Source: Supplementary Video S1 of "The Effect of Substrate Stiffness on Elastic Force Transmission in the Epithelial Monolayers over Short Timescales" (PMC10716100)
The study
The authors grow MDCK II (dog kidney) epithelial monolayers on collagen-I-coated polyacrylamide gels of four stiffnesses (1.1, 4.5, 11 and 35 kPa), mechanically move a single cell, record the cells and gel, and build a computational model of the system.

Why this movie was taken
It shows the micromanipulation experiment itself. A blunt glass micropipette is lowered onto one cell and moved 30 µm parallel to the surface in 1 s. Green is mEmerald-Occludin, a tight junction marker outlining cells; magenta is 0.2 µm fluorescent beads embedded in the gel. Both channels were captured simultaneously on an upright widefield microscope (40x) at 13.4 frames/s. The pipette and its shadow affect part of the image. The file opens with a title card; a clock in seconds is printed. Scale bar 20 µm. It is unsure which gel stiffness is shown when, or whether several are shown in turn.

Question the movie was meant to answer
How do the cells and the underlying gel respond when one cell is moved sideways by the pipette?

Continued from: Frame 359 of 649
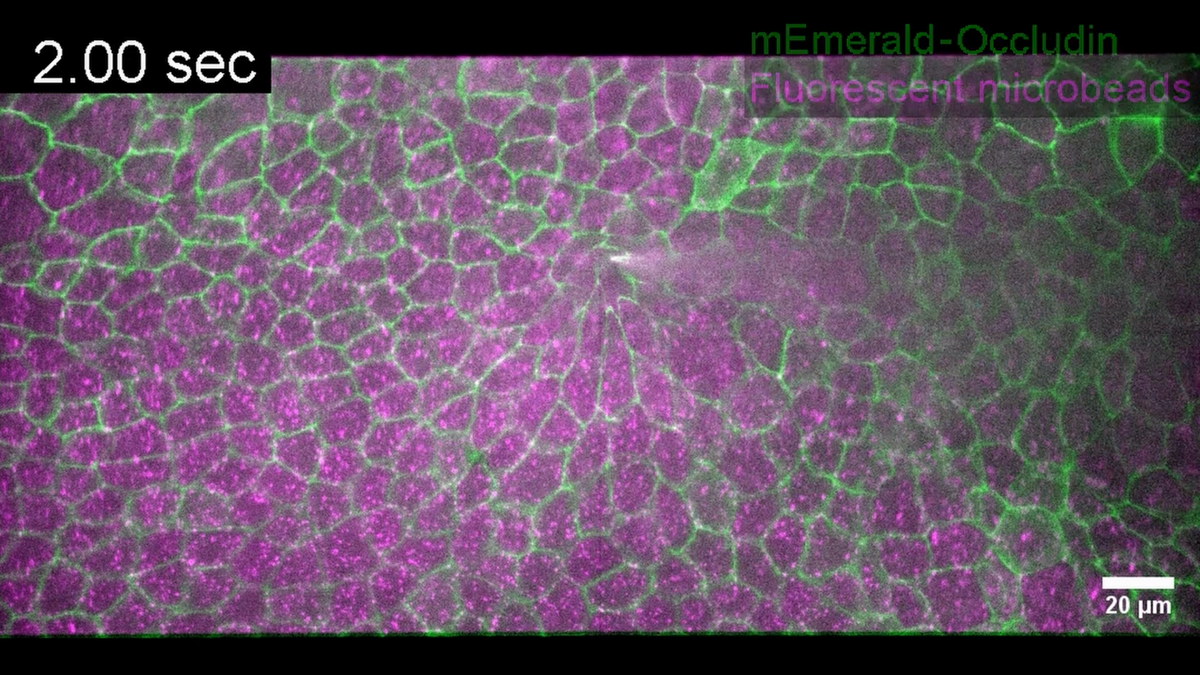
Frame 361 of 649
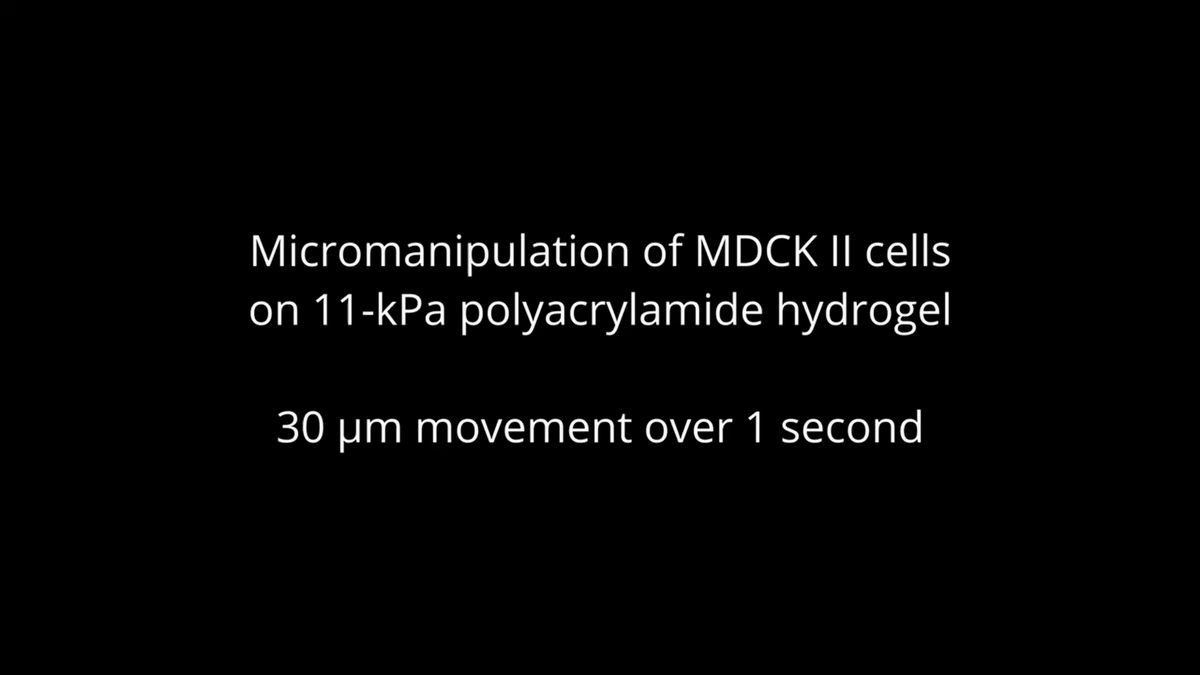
The experiment moves to a third MDCK II monolayer, on an 11 kPa gel given the same 30 µm pull in 1 s. The 4.5 kPa sheet was last seen with its wedge-shaped cells still drawn toward the tip, so its release, and therefore how elastic that strain was, is again not shown.

The step from 4.5 to 11 kPa may matter less than the numbers suggest. Epithelial cells usually measure around a kilopascal or a few by indentation, so on 11 kPa the cells are probably the softer partner. Once the gel hardly yields, further stiffening should add little confinement, and most of the imposed movement must be taken up by cell stretching, by shear between apex and base, or by adhesions slipping. Occludin vertices moving over nearly stationary beads would show such decoupling, but would not separate shear from slip. No cells or beads are visible yet.

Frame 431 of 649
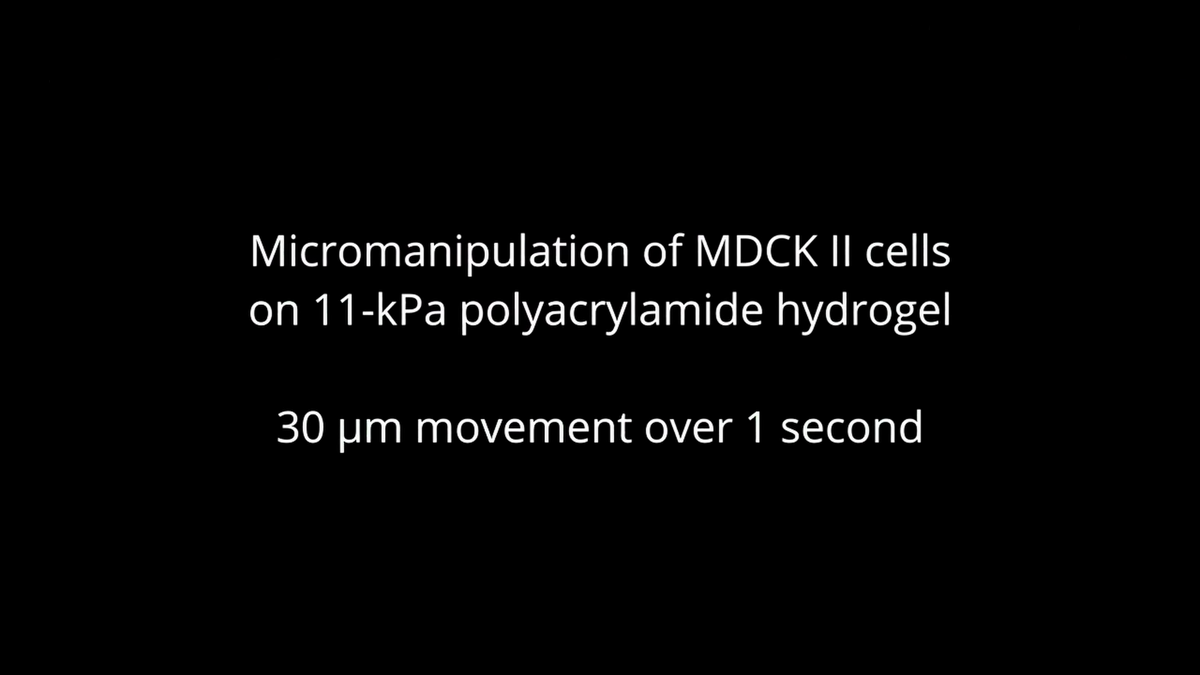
The third MDCK II monolayer, on the 11 kPa gel, has still not been shown: only the caption remains, so this interval says nothing about how its cells or gel respond, and the idea that confinement levels off above the cells' own stiffness stays untested. The time on the caption is not experimental time either, so no resting or relaxation of the tissue should be read into it.

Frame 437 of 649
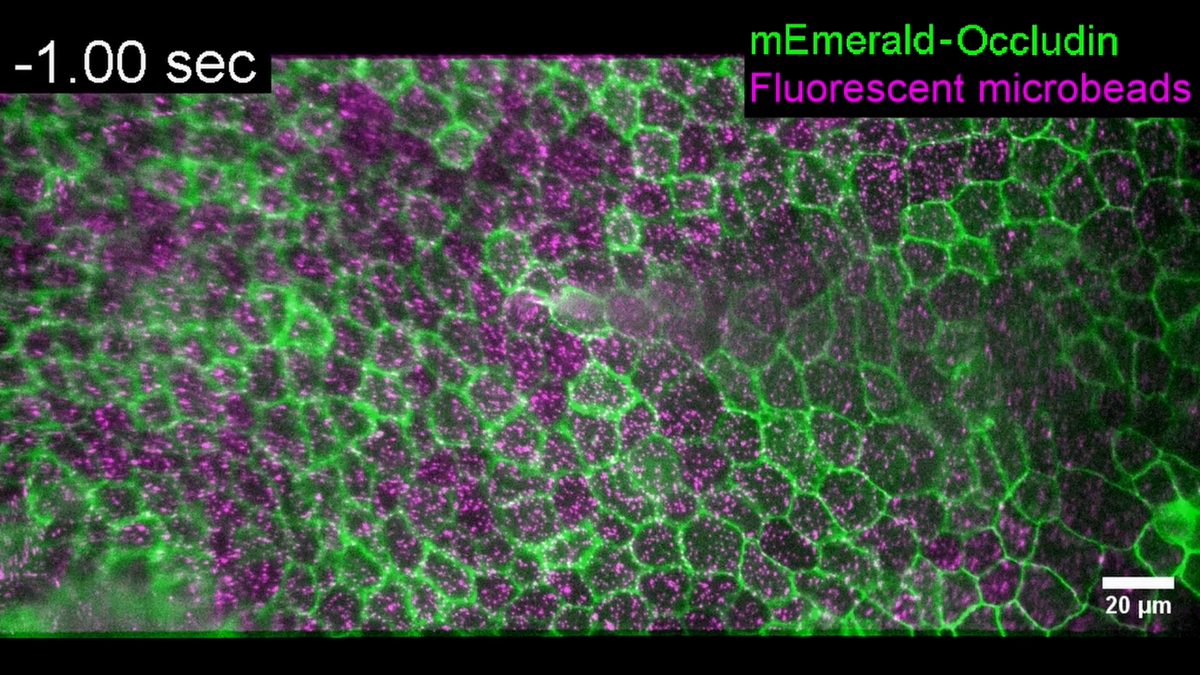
The third MDCK II monolayer, on the 11 kPa gel, is a closed sheet awaiting its pull: occludin borders form a continuous polygonal network, and no vertex shifts while the clock stays at −1.00 s. This gives its reference shape but says nothing yet about confinement.

Near the tip, a cell with a clear occludin outline lies beside bright borders that crowd together. The tip has probably already pressed on or pinched the tissue locally, although glare from the glass could contribute, and contact is not proven.

The sheet is a mosaic of occludin expression: brightly outlined cells sit among dim ones whose borders are faint but traceable, including a group beside and behind the tip. Dimness here probably means little tagged occludin rather than a missing cell. Cells range from about 10 to nearly 20 µm across, so packing varies within one sheet and could influence how strain spreads.

Beads are resolved beneath many cells on both sides of the tip, so gel motion may be readable here. Their overlap with cells reflects projection through the gel and need not mean uptake.

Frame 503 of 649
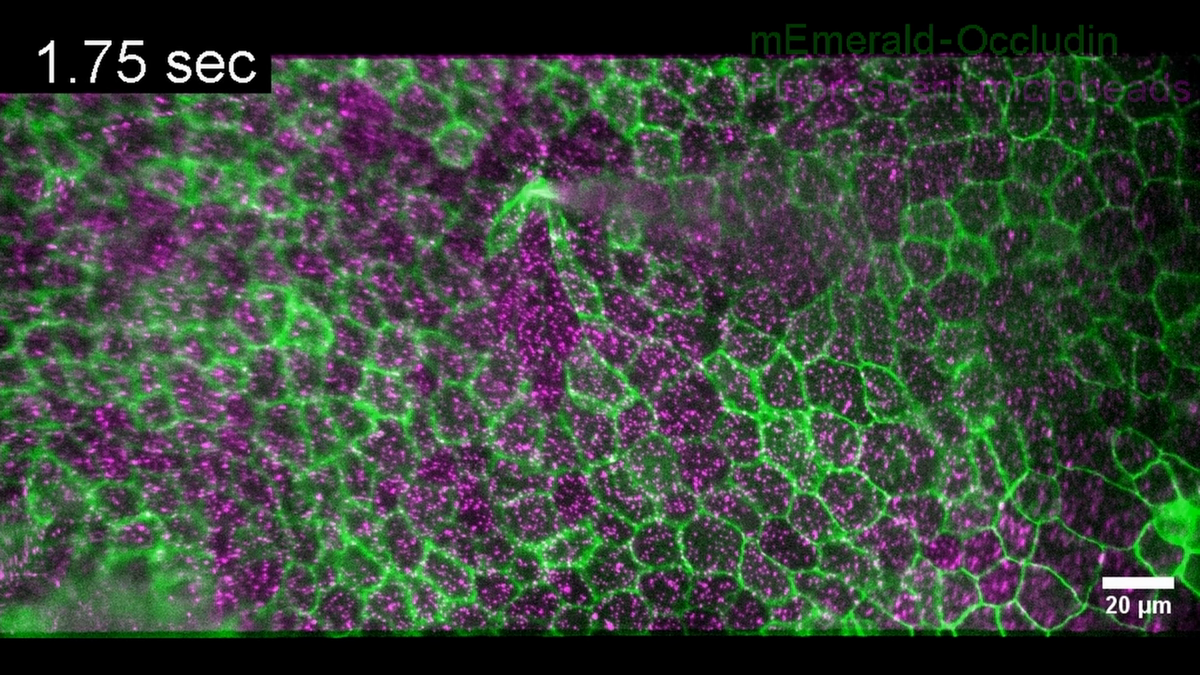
The third monolayer, on 11 kPa, is pulled and then held. From about 0 s the tip carries the tissue roughly 30 µm, reaching its end position by 1.00 s. Borders pack into a bright fold at the tip, which confirms contact, and the clear-outlined cell beside it trails behind, stretching from about 16 to 24 µm and narrowing.

Between the trailing strands lies a wedge with little occludin signal. It is not a hole: faint borders still cross it, and they trace back to dim cells that sat behind the tip at rest and have lengthened, one of them from about 13 to 20 µm. No tear is visible.

The gel now hardly yields. Beads shift at most about 3 µm, even under cells drawn far past them, and those behind the starting point ease from about 2 µm at 0.75 s to 1.4 µm. Borders 25–35 µm behind the start move only about 1 µm, against 5–6 µm on 4.5 kPa, and cells 10–20 µm ahead of the final tip about 1 µm. Cells therefore deform, shear or slip over an almost fixed floor, and confinement is much tighter here.

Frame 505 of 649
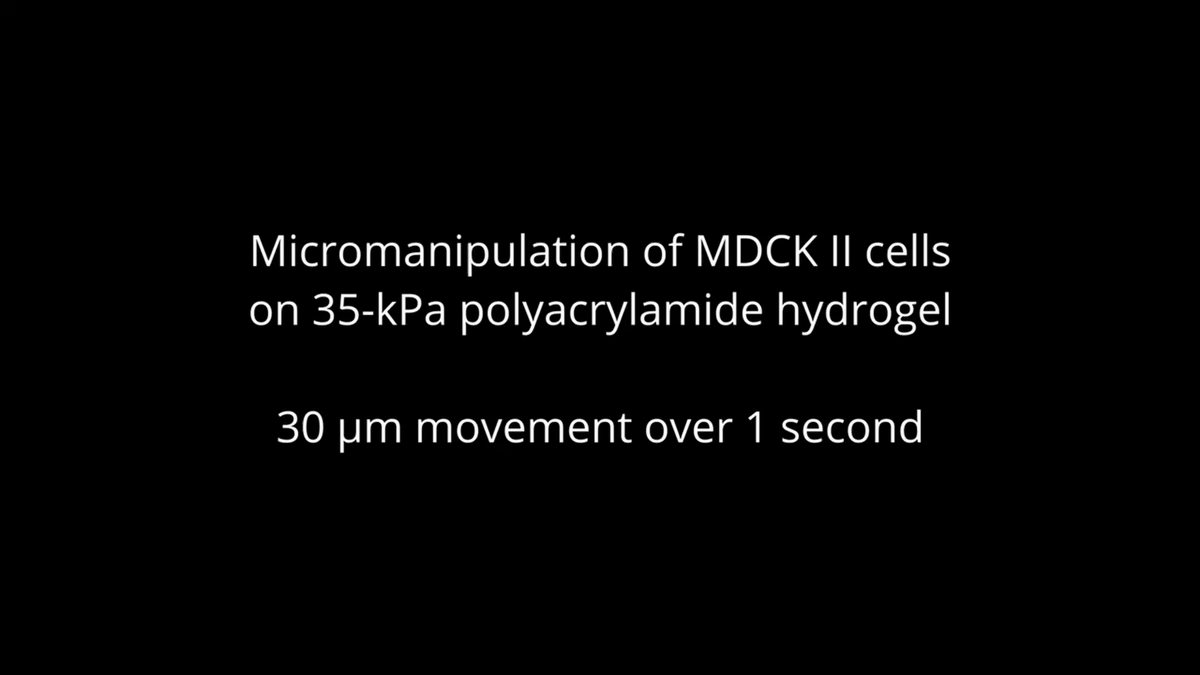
The experiment moves to its fourth and stiffest case, an MDCK II monolayer on a 35 kPa gel, given the same 30 µm pull in 1 s. The 11 kPa sheet was last seen still held at 1.75 s. Its release is not shown, so whether its stretched wedge of dim cells would have shortened elastically or stayed long remains unknown.

At 35 kPa the gel is probably many times stiffer than the cells and should act almost as a fixed floor. MDCK cells are typically only several micrometres to about 10 µm tall, so shear between apex and base alone could hardly absorb 30 µm. The contacted cell must probably also stretch strongly, slide on its adhesions or detach. If confinement levels off once the gel barely yields, neighbours should move about as on 11 kPa, while a clearly tighter pattern would argue against that. One monolayer per stiffness cannot separate gel effects from packing or pipette contact. No cells or beads are visible yet.

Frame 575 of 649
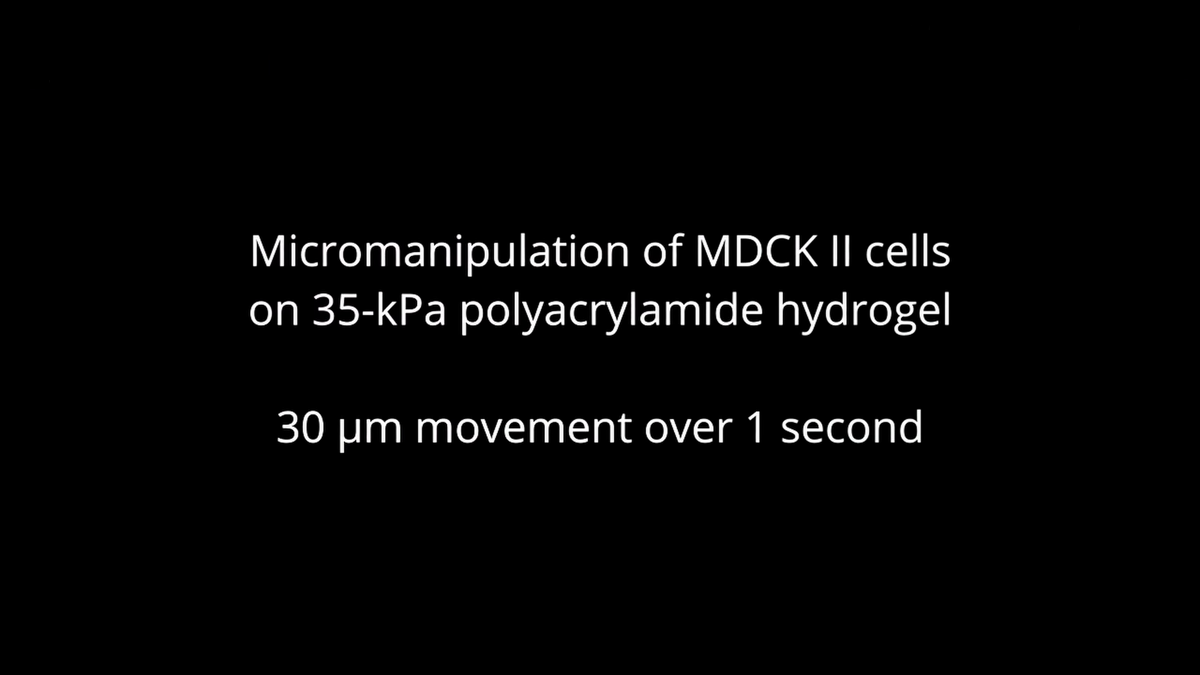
The fourth MDCK II monolayer, on the 35 kPa gel, has not yet appeared: only its caption is present throughout this interval, so nothing is learned about how these cells or their gel respond. The time spent on the caption is not experimental time, and no resting, relaxation or recovery of any sheet should be read into it.

The prediction for the stiffest gel therefore stays open. Once the sheet is shown, the most telling evidence will be whether beads stay put while nearby occludin borders are carried along, which would mean cells deform, shear or slip over an almost fixed floor, and whether the borders trailing the tip remain continuous or part, which would point to junctions or adhesions reaching their limit.

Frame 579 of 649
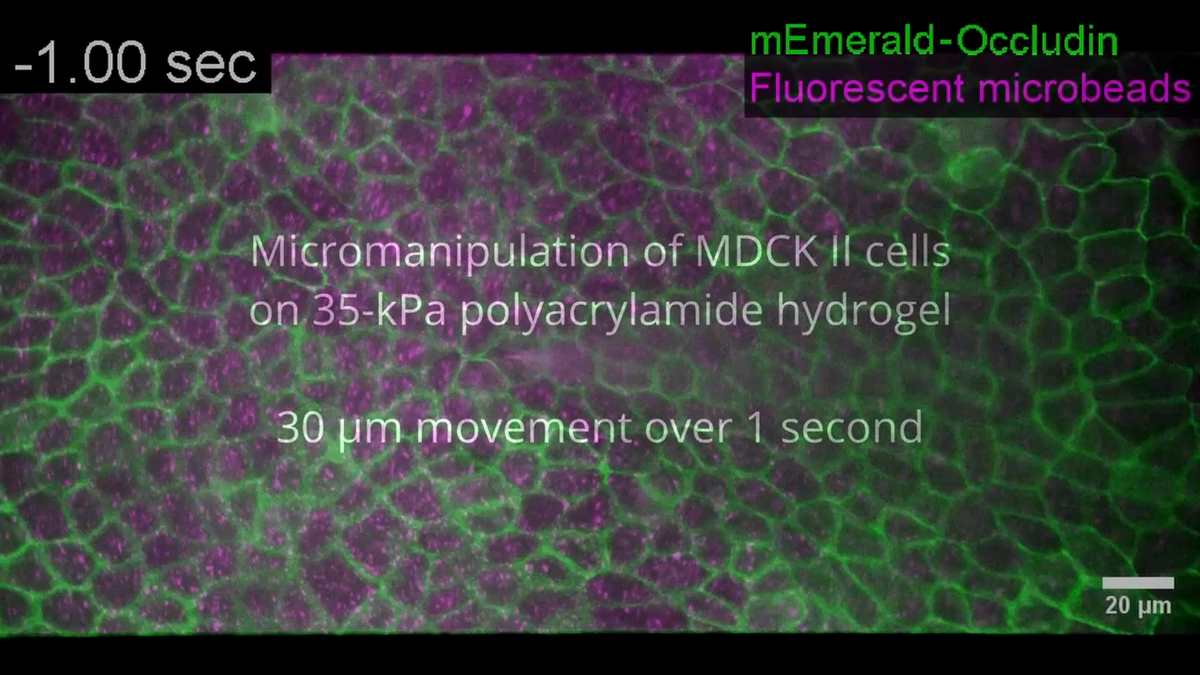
The fourth MDCK II monolayer, on the 35 kPa gel, is a closed sheet in its unloaded reference state: occludin borders form a continuous polygonal network, and no vertex shifts while the clock stays at −1.00 s. Most cells are about 11–14 µm across, so 30 µm is again a little over two cell widths and packing is broadly similar to the earlier sheets.

Several borders meet at a point just beside the faint tip. They may have been drawn together by contact, but an ordinary multicellular vertex would look similar.

Bead signal is strong inside many cell outlines and weaker beneath their borders. Because the upright microscope views the gel through the cells, domed cell bodies probably refract the bead light, and bright occludin may mask beads at the borders. Some apparent bead motion during the pull could therefore come from cells moving above a still gel, so bead shifts near the tip will need caution. How this sheet responds is not yet visible.

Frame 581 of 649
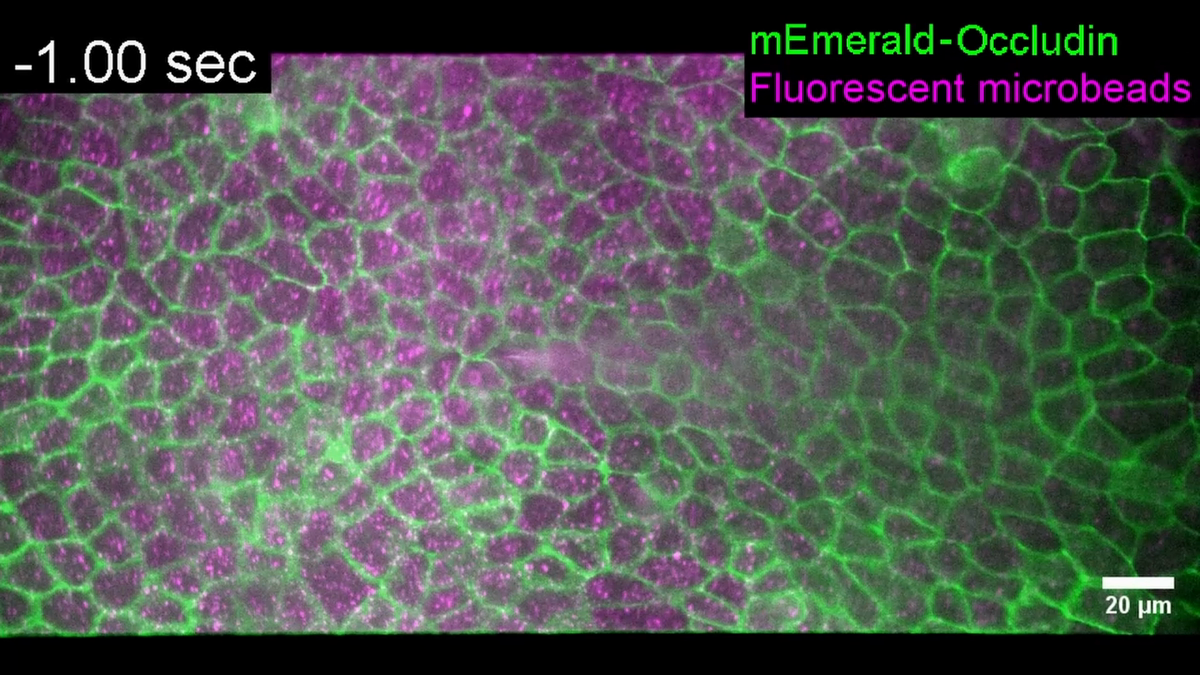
The fourth monolayer, on 35 kPa, is still at rest: the clock stays at −1.00 s, and occludin vertices and beads hold their positions as the caption clears, so this remains the unloaded reference for the stiffest gel.

The cells now visible around the tip make contact a little more likely. Several borders converge just where the glass streak ends, and one arcs from that point around a neighbouring cell, as if the apical surface were locally pinched. No movement accompanies this, so an ordinary vertex cannot be excluded.

Occludin is crisp and beads faint on the shaft's side of the sheet, while on the other side beads are distinct and many borders broader. The focal plane therefore probably lies nearer the apical junctions on the shaft's side and nearer the gel on the other, although the shaft's shadow may also dim beads. Cell displacement should be easier to follow on the first side and gel displacement on the second.

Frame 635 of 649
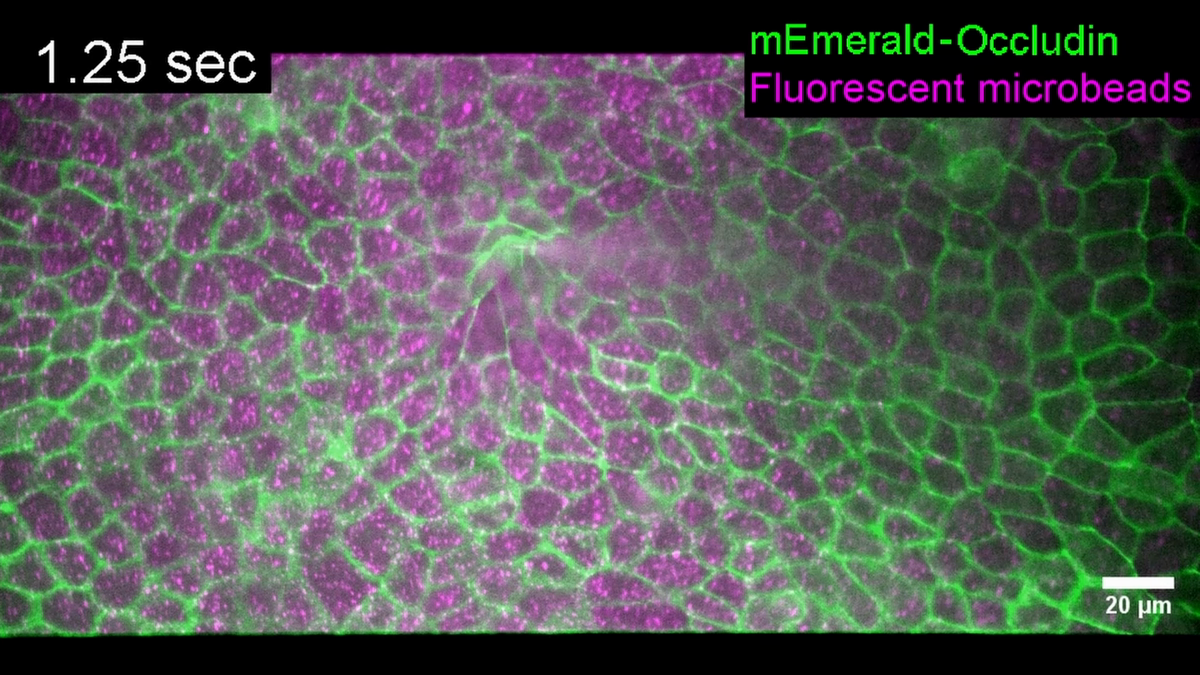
The fourth monolayer, on 35 kPa, takes the pull locally. The tip is still at rest at 0.00 s, has covered about a third of its path by 0.50 s and settles slightly over 30 µm away by 1.25 s. The convergent borders I was unsure about travel with it, so contact is confirmed. They pile into a bright fold at the tip, probably crowded membrane, since occludin recruitment would hardly be this fast.

Trailing cells become long wedges bounded by thin, straight occludin borders, suggesting stretched cells still joined, with no definite tear. Inside these wedges beads are too blurred to follow, but behind the starting point they can be: 8–15 µm back they move only about 2.4 µm, and 25–35 µm back about 1 µm, where borders move about 1.7 µm. Cells at the same height on 4.5 kPa moved 5–6 µm and carried the gel with them. Cells well ahead shift about 1 µm.

The stiff gel thus acts as a nearly fixed floor and confines the strain about as tightly as on 11 kPa, clearly more than on 4.5 kPa. This fits confinement levelling off once the gel barely yields.

